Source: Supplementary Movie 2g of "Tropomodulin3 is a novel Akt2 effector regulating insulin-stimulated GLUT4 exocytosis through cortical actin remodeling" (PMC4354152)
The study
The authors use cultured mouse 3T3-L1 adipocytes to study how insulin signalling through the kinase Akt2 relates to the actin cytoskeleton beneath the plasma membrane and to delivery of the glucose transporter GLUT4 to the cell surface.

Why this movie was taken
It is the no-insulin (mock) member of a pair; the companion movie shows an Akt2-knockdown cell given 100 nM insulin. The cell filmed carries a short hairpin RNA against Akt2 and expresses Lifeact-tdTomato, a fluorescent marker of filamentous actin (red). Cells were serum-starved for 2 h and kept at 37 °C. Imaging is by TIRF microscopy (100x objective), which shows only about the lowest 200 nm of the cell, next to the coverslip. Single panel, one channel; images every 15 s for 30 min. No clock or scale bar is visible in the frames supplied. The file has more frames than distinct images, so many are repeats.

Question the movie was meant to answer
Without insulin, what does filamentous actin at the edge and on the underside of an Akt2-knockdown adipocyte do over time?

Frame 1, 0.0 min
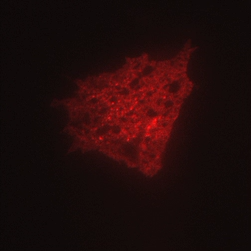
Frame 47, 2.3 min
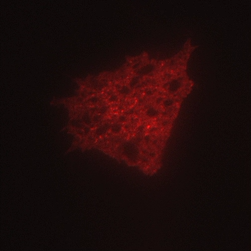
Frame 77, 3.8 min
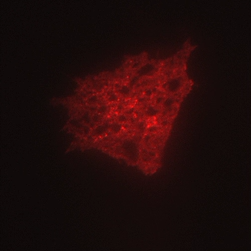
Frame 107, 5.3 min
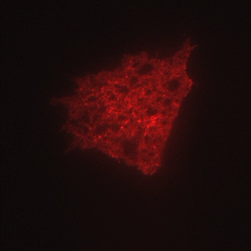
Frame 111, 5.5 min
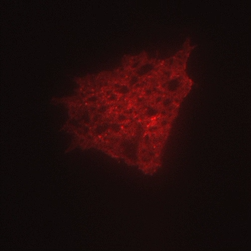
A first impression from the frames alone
One fixed cortical site repeatedly gathers, fans out and regathers actin beside the same gap, then weakens after about 24 min. Frames show one site outlasting many rearrangements: an elongated cluster at 0.0 min, one main spot at 2.3 min, two lobes at 14.0 min, a branched, star-like form at 20.6 min, near-dispersal at 24.5 min and partial return. The patch and the gap above it shift together with the slow whole-cell drift, so the site keeps its place relative to the gap. Mesh elsewhere does not build such a focus. Known from other cells: excitable Arp2/3 or Rho-myosin cortex can pulse, and asters can form. Inference: the gap may mark an organelle or membrane fold that locally recruits a nucleator or myosin, making this a pinned, excitable actin site active without insulin and with Akt2 depleted.

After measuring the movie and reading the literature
A lasting actin patch, with no demonstrated pulsing
On the underside of one resting fat cell, a dense actin patch keeps the same place beside a gap for all 30 minutes while changing shape and weakening slightly at the end, but repeated gathering and dispersal could not be told apart from the fluctuation seen at random places.

Two limits come first. The claim of recurrent gathering failed its test, and whether the patch is denser actin or merely closer to the glass cannot be tested without a membrane marker.

What is seen, in the one shAkt2 mock cell filmed, is a lasting actin-rich patch. With repeats removed and drift corrected, it averages 1.42 times its surroundings, above all 400 random positions. It forms the largest connected bright area in 121 of 121 images. Patch and gap slide about 2.5 pixels in camera coordinates but not in the cell's frame, so it is not an illumination spot. Its outline changes from streak to branched form to lobes, though its fine pattern decays as fast as the mesh elsewhere.

Repeated gathering and dispersal are not shown. Relative to its surroundings the patch has four peaks, against a median of five at random sites, and no dominant period. When regular 10% pulses were added to random sites, the spectral test found them at 87-91% of sites; irregular 15% bumps were caught at only 50-69%. Strong regular pulsing is therefore unlikely, but weak or irregular episodes remain possible, and the patch's variability is at about the 90th percentile. Raw brightness mostly follows a whole-cell rise and fall of unknown cause (r = 0.83; gaps 0.99). At the supposed near-dispersal it is still 32% above its surroundings. The late weakening is real but small, about 9%, exceeding 99.5% of random sites.

The gap's role is untested. Most of the inner cell (62%) is as near to a gap, and 11 of 13 sizeable gaps have no comparable focus. Five of five other movies contain weaker lasting bright areas, including the control; none is as constant. With one cell per condition, neither Akt2 loss nor absence of insulin can be credited.

The paper shows this cell as small stills and plots flat averaged ventral signal for mock cells; the passages read do not mention the patch. The nearest opened paper describes Arp2/3-dependent ventral stars and asters in HeLa cells. What is left as new is one broad, stationary patch in one adipocyte: a modest case of a familiar kind. A membrane marker and more cells are the deciding tests.

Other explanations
These overlap, so they do not sum to one. 1. Pinned excitable actin site at an organelle or fold. FOR: fixed place, shape changes, CV near the 90th percentile. AGAINST: no excess peaks or period, while injected regular 10% pulses would have been found at 87-91% of sites. The gap link is weak: 62% of the inner cell lies within the same 7 px of a sizeable gap, and 11 of 13 such gaps have no neighbour above 1.22, the others being this one (1.41) and one at 1.33. About 0.10. 2. Height or thickness as the main cause of the excess. FOR: gaps and patch share the whole-cell changes. AGAINST: branched shapes inside the patch are not explained by a static height map. Untestable here; about 0.35. 3. Fixed illumination hot spot. FOR: top sites in some other movies lie at similar field positions. AGAINST: moves with the cell. Under 0.05. 4. Podosome rosette or invadopodium. FOR: dense, ventral. AGAINST: no ring or discrete cores seen; no markers. About 0.05. 5. Actin star or aster. FOR: occasional arms. AGAINST: no steady centre with radial arms; resolution too low. About 0.1. 6. Lipid-droplet actomyosin. FOR: adipocyte, nearby gap. AGAINST: gap unidentified and most gaps lack it. About 0.1.

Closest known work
Nearest, opened: PMC5316839 (passages). Same: Lifeact, ventral cortex, branched actin foci (stars about 5 um, asters smaller), Arp2/3-dependent. Differs: HeLa during adhesion, many patterns per cell, much finer resolution. Left as new: one broad patch holding its place for 30 min in one adipocyte, mechanism unknown. Also opened: PMC5380971, transient FMNL1, myosin IIa and actin foci between dissociating lipid droplets; droplets labelled there, gap unidentified here. PMC5708734, small mobile Arp2/3-dependent cortical nodes; smaller and moving. PMC4370635, ventral cortactin rosettes that expand and disassemble in minutes; ring-like, ARF6-driven, cancer cells. PMC4381253, Akt2 suppression has little effect on Src-induced podosomes but Akt2 enhances phorbol-ester-induced ones; fibroblasts. Not opened, abstract opening only: PMC9000090, model of pulsatile actomyosin. PMC4914018, the authors' commentary, unavailable, so it could not be checked.

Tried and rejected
Fixed illumination spot: rejected. Gap-inflated contrast: masking gaps lowers the ratio from 1.50 to 1.42, still beyond 400 random sites. Late weakening as loss of sharpness: texture elsewhere 0.099 at 18-24 min and 0.100 after; as random drift: 99.5th percentile. Regular pulses: not found, with a positive control. Gap adjacency as special: weak, since 62% of the inner cell is as close to a gap. Unusual rearrangement rate: ordinary. Saturation: at most 22 pixels in sampled frames. Corrected from my first draft: blob areas there were total bright pixels within 14 px; connected blobs are now used.

